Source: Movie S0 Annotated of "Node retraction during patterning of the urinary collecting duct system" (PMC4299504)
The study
The authors culture embryonic mouse kidneys and follow the branched collecting duct tree by time-lapse over several days, to study how its form develops after the early branching period.

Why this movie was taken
It is the wide-field view of a kidney in low-volume (Sebinger) culture, giving context for closer views. The kidney was isolated at E11.5 from an Lgr5-EGFP-ires-CreERT2 knock-in embryo, with no treatment described, and moved to an in-incubator microscope after 7 days. Single greyscale panel, apparently transmitted light; no fluorescent signal is described for it. In this culture, immature nephrons lie in a crowded outer cortex and the medulla is relatively empty, so its ducts are easier to see. The authors drew the rings: red around selected branch points (nodes), blue around selected collecting ducts. They are not biological signal. Images were captured every 15 min for 57 h; the file has 114 frames, so whether it is a subset or a section is unsure. No clock or scale bar.

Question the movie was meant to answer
Does the collecting duct tree change over this period, in the ringed areas and elsewhere, and if so how?

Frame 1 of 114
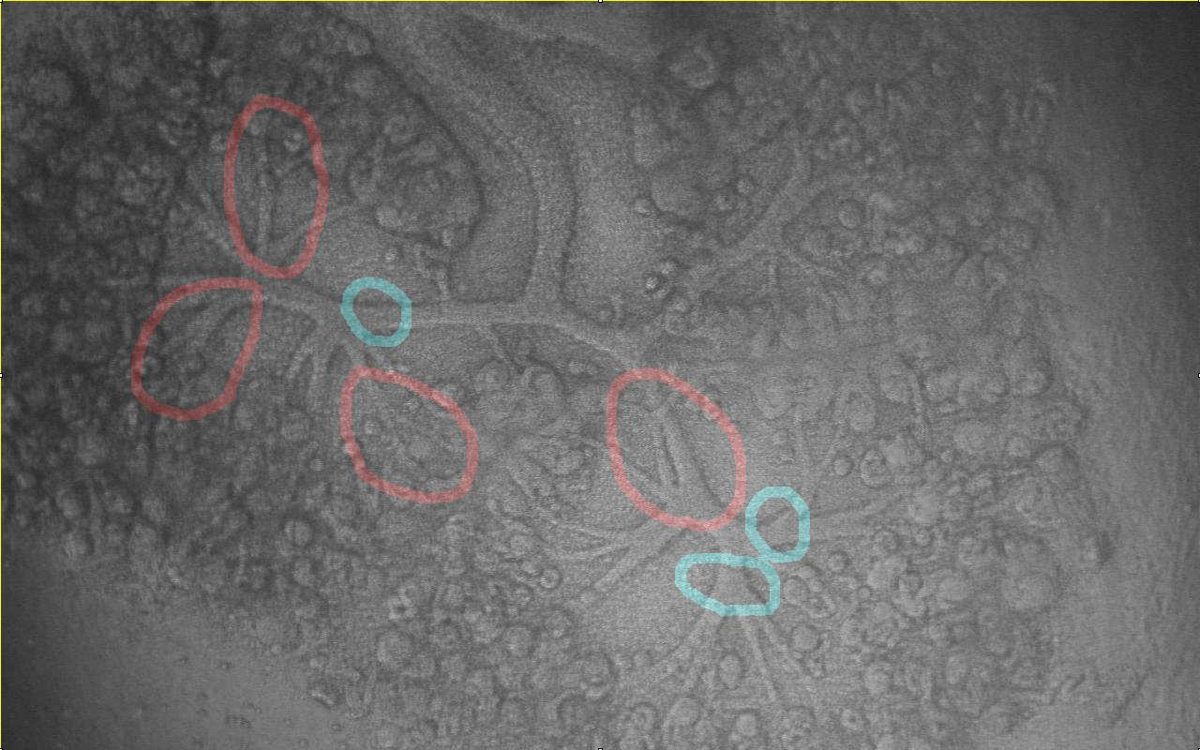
This is a mouse kidney explant with two epithelial systems sharing one tissue. The ureteric bud has branched into the collecting duct tree, while the mesenchyme around its tips forms nephrons. Tips normally signal to nephron progenitors through factors such as Wnt9b, and the mesenchyme returns GDNF, which drives further branching. In vivo, the tree is later reshaped into long ducts converging on the papilla and pelvis. The film asks whether ducts and branch points, once made, stay fixed or are remodelled, in a culture with no blood flow and little depth.

After about a week in culture, the tree is already elaborate. A trunk, probably the ureter within its broad sheath, meets a T-junction and splits into two main arms. Each arm leads to branch points from which slender ducts fan outward; several red-ringed nodes hold ducts diverging at narrow angles, and the blue rings mark duct stretches between junctions. The medulla around them is fairly clear, whereas the cortex is packed with rounded bodies, probably immature nephrons and duct tips seen end-on. In the close-up, straight ducts run from a blue-ringed segment into this crowded periphery. Without cell labels, many of these structures cannot be identified firmly, and one frame cannot show whether the nodes are moving.

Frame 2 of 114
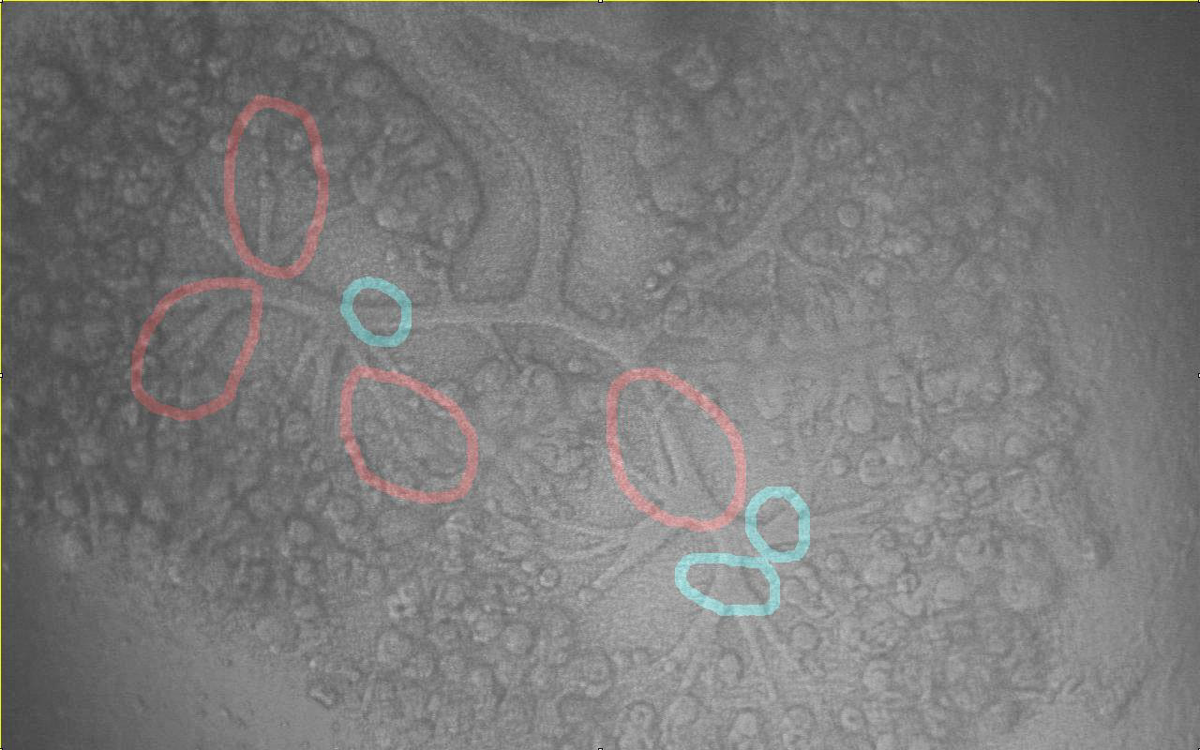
The collecting duct tree has not visibly changed over this one step, probably 15 to 30 minutes. The T-junction, both main arms and the ducts diverging within the red-ringed nodes keep their arrangement, and the blue-ringed segments show no measurable lengthening or shortening. Some ducts on the side of the tree away from the close-up look crisper, but the lighting and probably the focus shifted between frames, so this is not evidence of growth.

This stillness sets a lower limit on the timescale. Any remodelling here must be slower than a single frame, as expected if a node moves only when many epithelial cells rearrange, divide or change shape while the walls stay sealed around the lumen. In other work on embryonic kidneys, such changes take hours to days. The cells may well be active now, but individual cells cannot be resolved at this magnification.

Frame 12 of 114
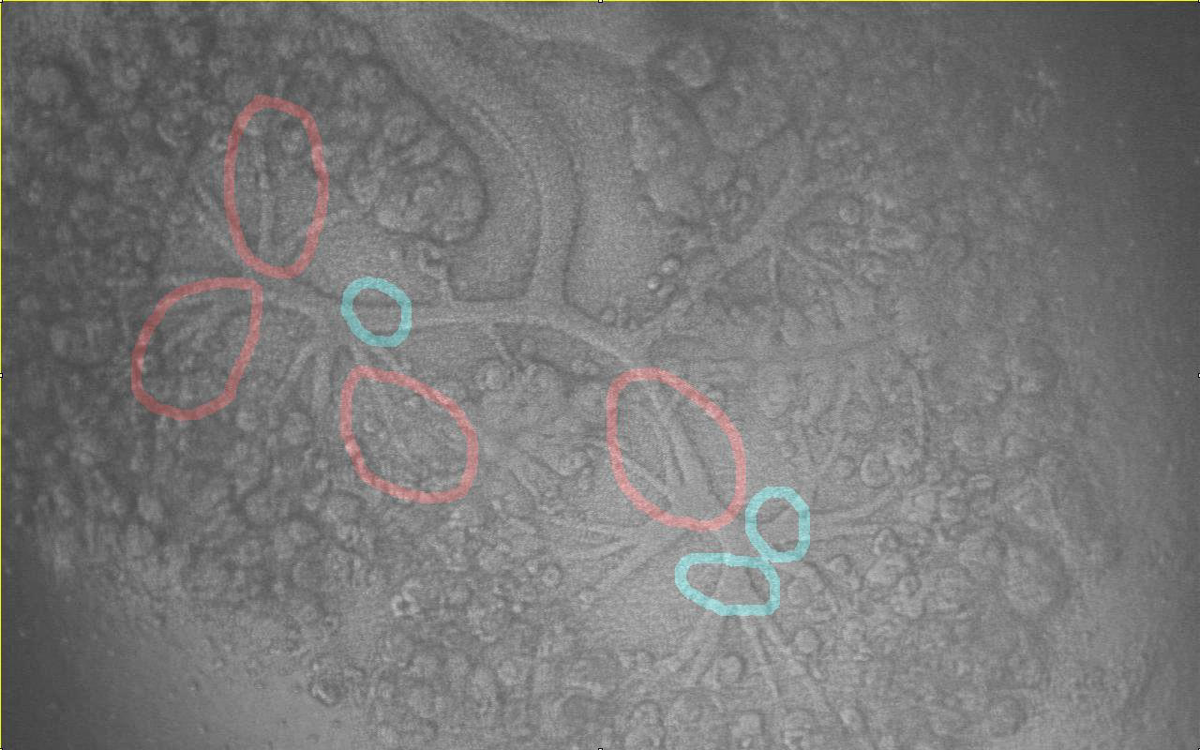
Over these ten frames, a few hours at most, the collecting duct tree keeps its architecture. The T-junction, both main arms and the ringed nodes hold their positions, and the blue-ringed segments show no clear change in length. The ducts in the large node nearest the two blue rings look slightly rearranged, but their outlines are too soft to show that the branch point has moved.

The unringed side arm now shows a fuller fan of slender ducts, and the ducts running from the blue-ringed segment into the cortex are easier to trace. Meanwhile, the cortical margin blurs and a large rounded body near it, possibly a nephron or dilated tubule, becomes more distinct. This mixture of gains and losses suggests a shifting focal plane, perhaps with some settling or flattening of the explant, so the ducts were probably there already rather than newly branched. Any node remodelling is therefore slow even on a scale of hours.

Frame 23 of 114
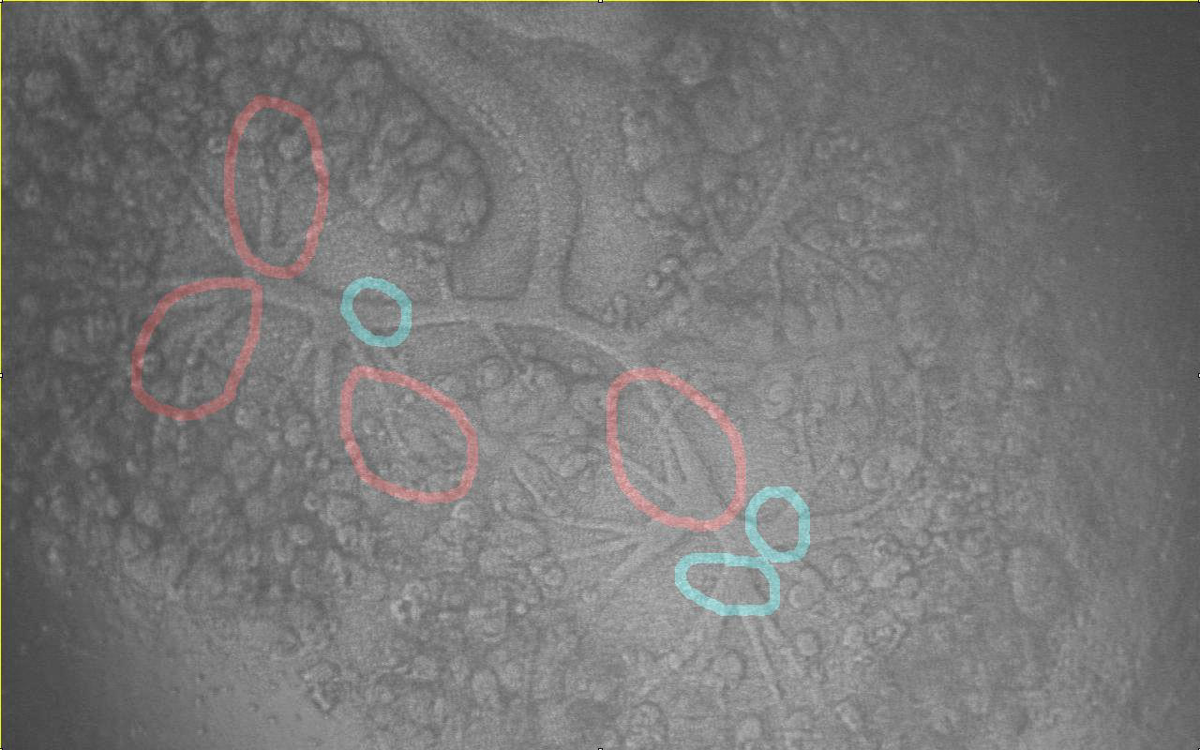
The collecting duct tree still holds its form, now some 5 to 11 hours into the film, depending on whether every captured image was kept. The T-junction and both main arms stay in place, the large ringed node keeps its narrow-angled ducts, and the blue-ringed segments show no clear change in length.

In the ringed node nearest the ureter-side lobes, the fork has come slightly closer to the arm, by less than a tenth of the length of its stem. One of its daughter ducts bends in nearer to the stem as this happens. The shift is small but would fit a branch point starting to retreat toward its parent.

The side arm's fan and the ducts entering the cortex have softened again, while the lobed cortical bodies beside the ureter have sharpened. This reversal strengthens the earlier view that those ducts were already present and only their visibility varies with focus. The large rounded body at the margin persists in place without obvious swelling. Cell rearrangement or proliferation in the duct walls could be behind the fork's shift, but the cells are not resolved.

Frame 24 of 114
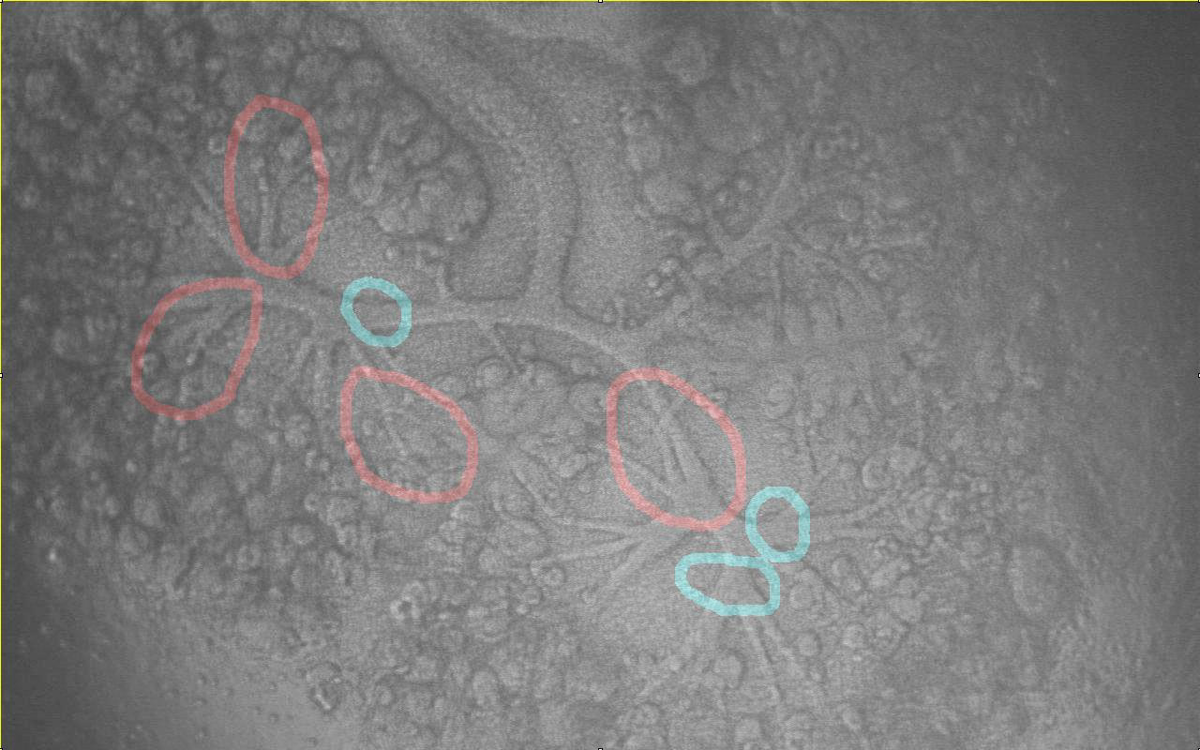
The collecting duct tree did not visibly remodel over this single step. The T-junction, both main arms and the narrow-angled ducts of the large ringed node keep their arrangement, and the blue-ringed segments keep their length. The side arm can now be traced from its fan of ducts back toward the main arm beside the T-junction, and the ducts converging just beyond the large ringed node stand out more clearly, while the fork in the ringed node nearest the ureter-side cortical lobes softens.

Epithelial tubes could hardly grow or join over such distances in one interval, so this is a return of focus to ducts already present, matching the view around frame 12. It does help to show that the side arm is probably a major branch of the same tree. Slow cell division or rearrangement in the duct walls remains possible, but it would be hidden beneath these swings in focus.

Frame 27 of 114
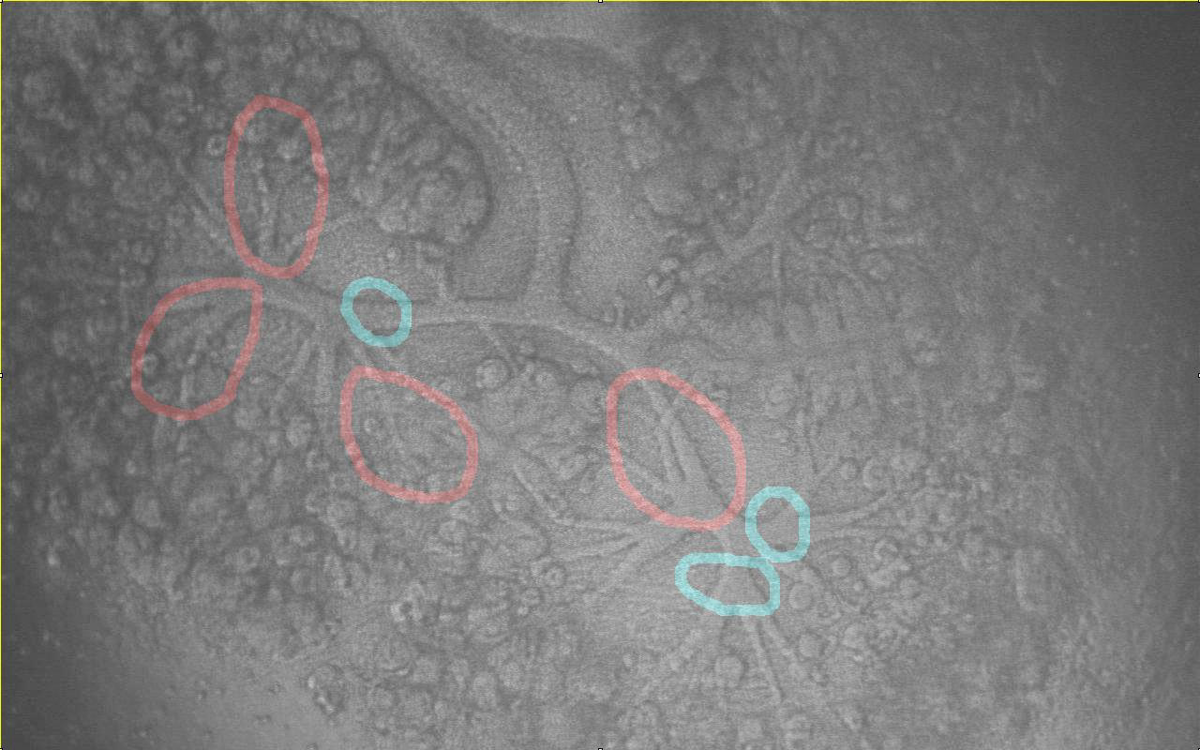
The collecting duct tree keeps its layout over these three intervals, about 45 to 90 minutes. The T-junction, main arms and ringed nodes stay in place, and the blue-ringed segments do not measurably shorten.

A group of ducts dropping from the arm opposite the large node, between its ringed nodes, becomes easier to follow into the cortex, and the narrow fork inside the large node sharpens. Meanwhile the side arm's fan and the rounded body at the far margin soften. The same ducts could be traced to the arm from the opening frames, so this is probably another focal shift through a slightly uneven explant rather than duct growth.

These ducts do show that this arm, too, feeds several closely spaced branches. In other kidneys, such clusters can arise when the segments between successive branch points shorten. Any shortening here is too slow to separate from the changing focus within so short a time.

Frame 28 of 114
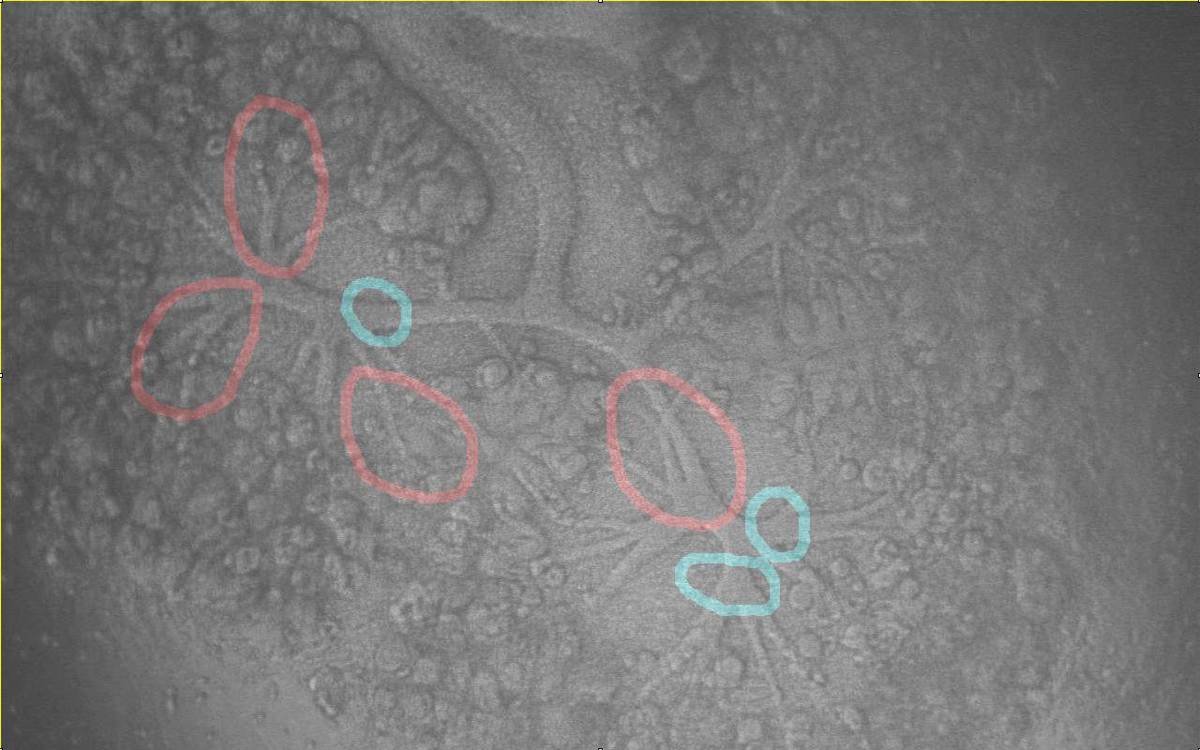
The collecting duct tree did not visibly remodel over this single step. The T-junction, both main arms and the narrow-angled ducts of the large node keep their layout, and the blue-ringed segments hold their length.

The red-ringed node below the single blue ring now shows a short, straight duct where little could be traced before. The parallel ducts lying between this node and the large one, the fork in the node nearest the ureter-side lobes, and the side arm's fan are clearer too. The ducts dropping from the arm just beside that blue ring have softened, reversing part of the last change. Epithelium could hardly build or move ducts at several separate sites within one interval, so focus has probably shifted again.

The new view does suggest that this node contains slender ducts of its own, giving a reference for judging later whether its branch point moves. Slow rearrangement or division in the duct walls remains possible but unseen.

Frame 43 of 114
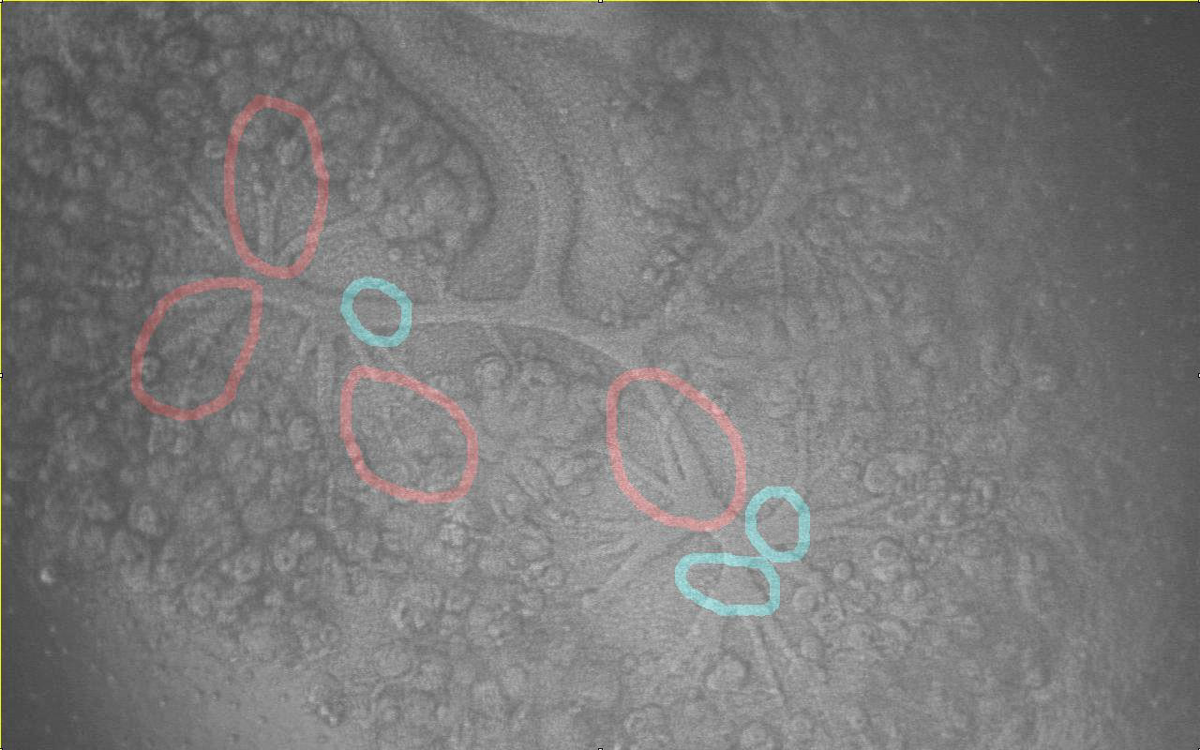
The collecting duct tree keeps its overall plan over these 15 intervals, about 4 to 7.5 hours, but its nodes are slowly being remodelled. In the ringed node nearest the ureter-side lobes, the fork has moved toward the main arm, and its stem has lost nearly a third of the length it had in the opening frames. The branch point is retreating toward the parent duct, so a stemmed Y is on its way to a V. In the large node, a slender duct that leaves the hub and runs back beside the arm also has a slightly shorter stem before its daughters part. Epithelial cells could do this by moving from stem into daughter ducts, or into the parent, while the lumen stays continuous.

The lower blue-ringed duct keeps its length but looks a little broader just before it splits, a change still close to the limit of what its soft outlines allow. Elsewhere ducts fade and sharpen with focus, including the short duct in the node below the single blue ring. Cortical bodies mostly hold their positions, so bulk drift of the explant is unlikely to explain a fork shift.

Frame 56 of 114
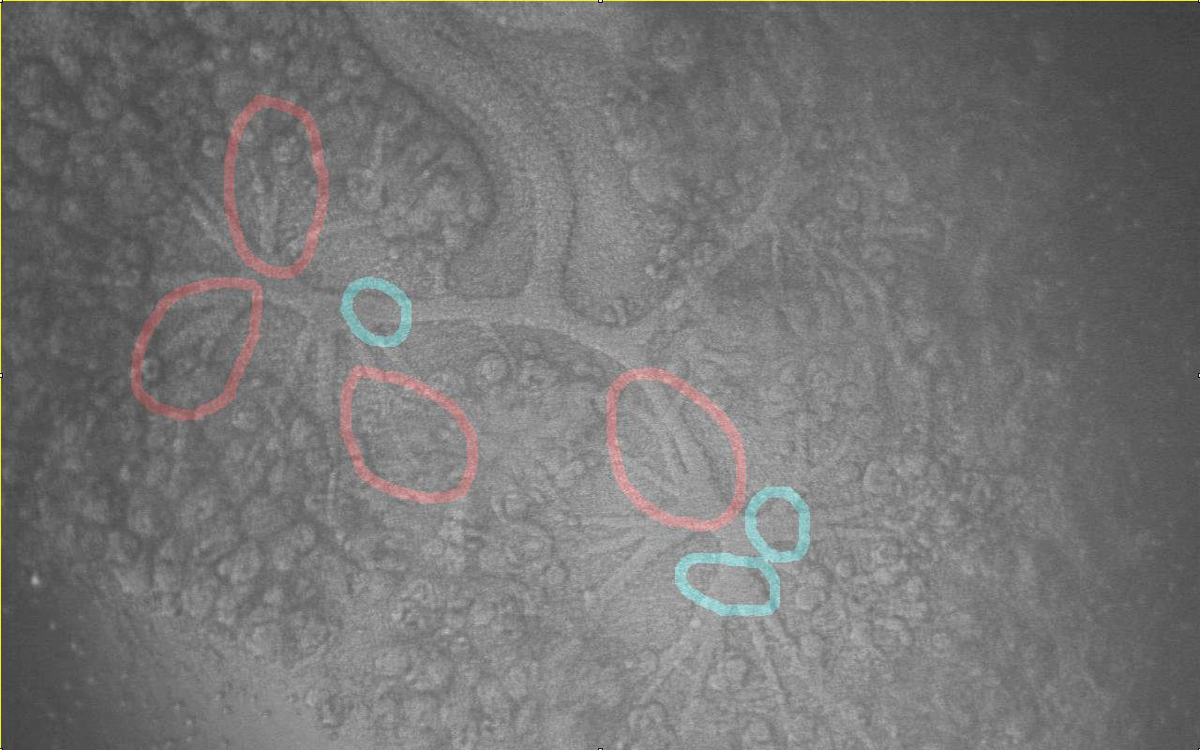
The collecting duct tree keeps its main architecture over these 13 intervals, about 3 to 6.5 hours, while node remodelling continues and the ducts feeding the nodes begin to thicken. The fork in the node nearest the ureter-side lobes has moved a little farther down, so its stem is now some 40% shorter than at the start. In the large ringed node, the slender duct beside the arm also keeps a shortened stem below its parting daughters, through several swings of focus.

The blue-ringed segments do not shorten but become broader. The lower one is nearly a third wider at its neck than in the opening frames, and broadens more where it splits toward the cortex. Cells passing back from retracting stems could add to the wall of the parent duct; division, a wider lumen or flattening of the tube could also do it. Ducts radiate toward the cortex from the broadened end, though focus probably accounts for how many can be seen. The cortical bodies in the close-up largely keep their arrangement, giving no sign of large-scale expansion there.

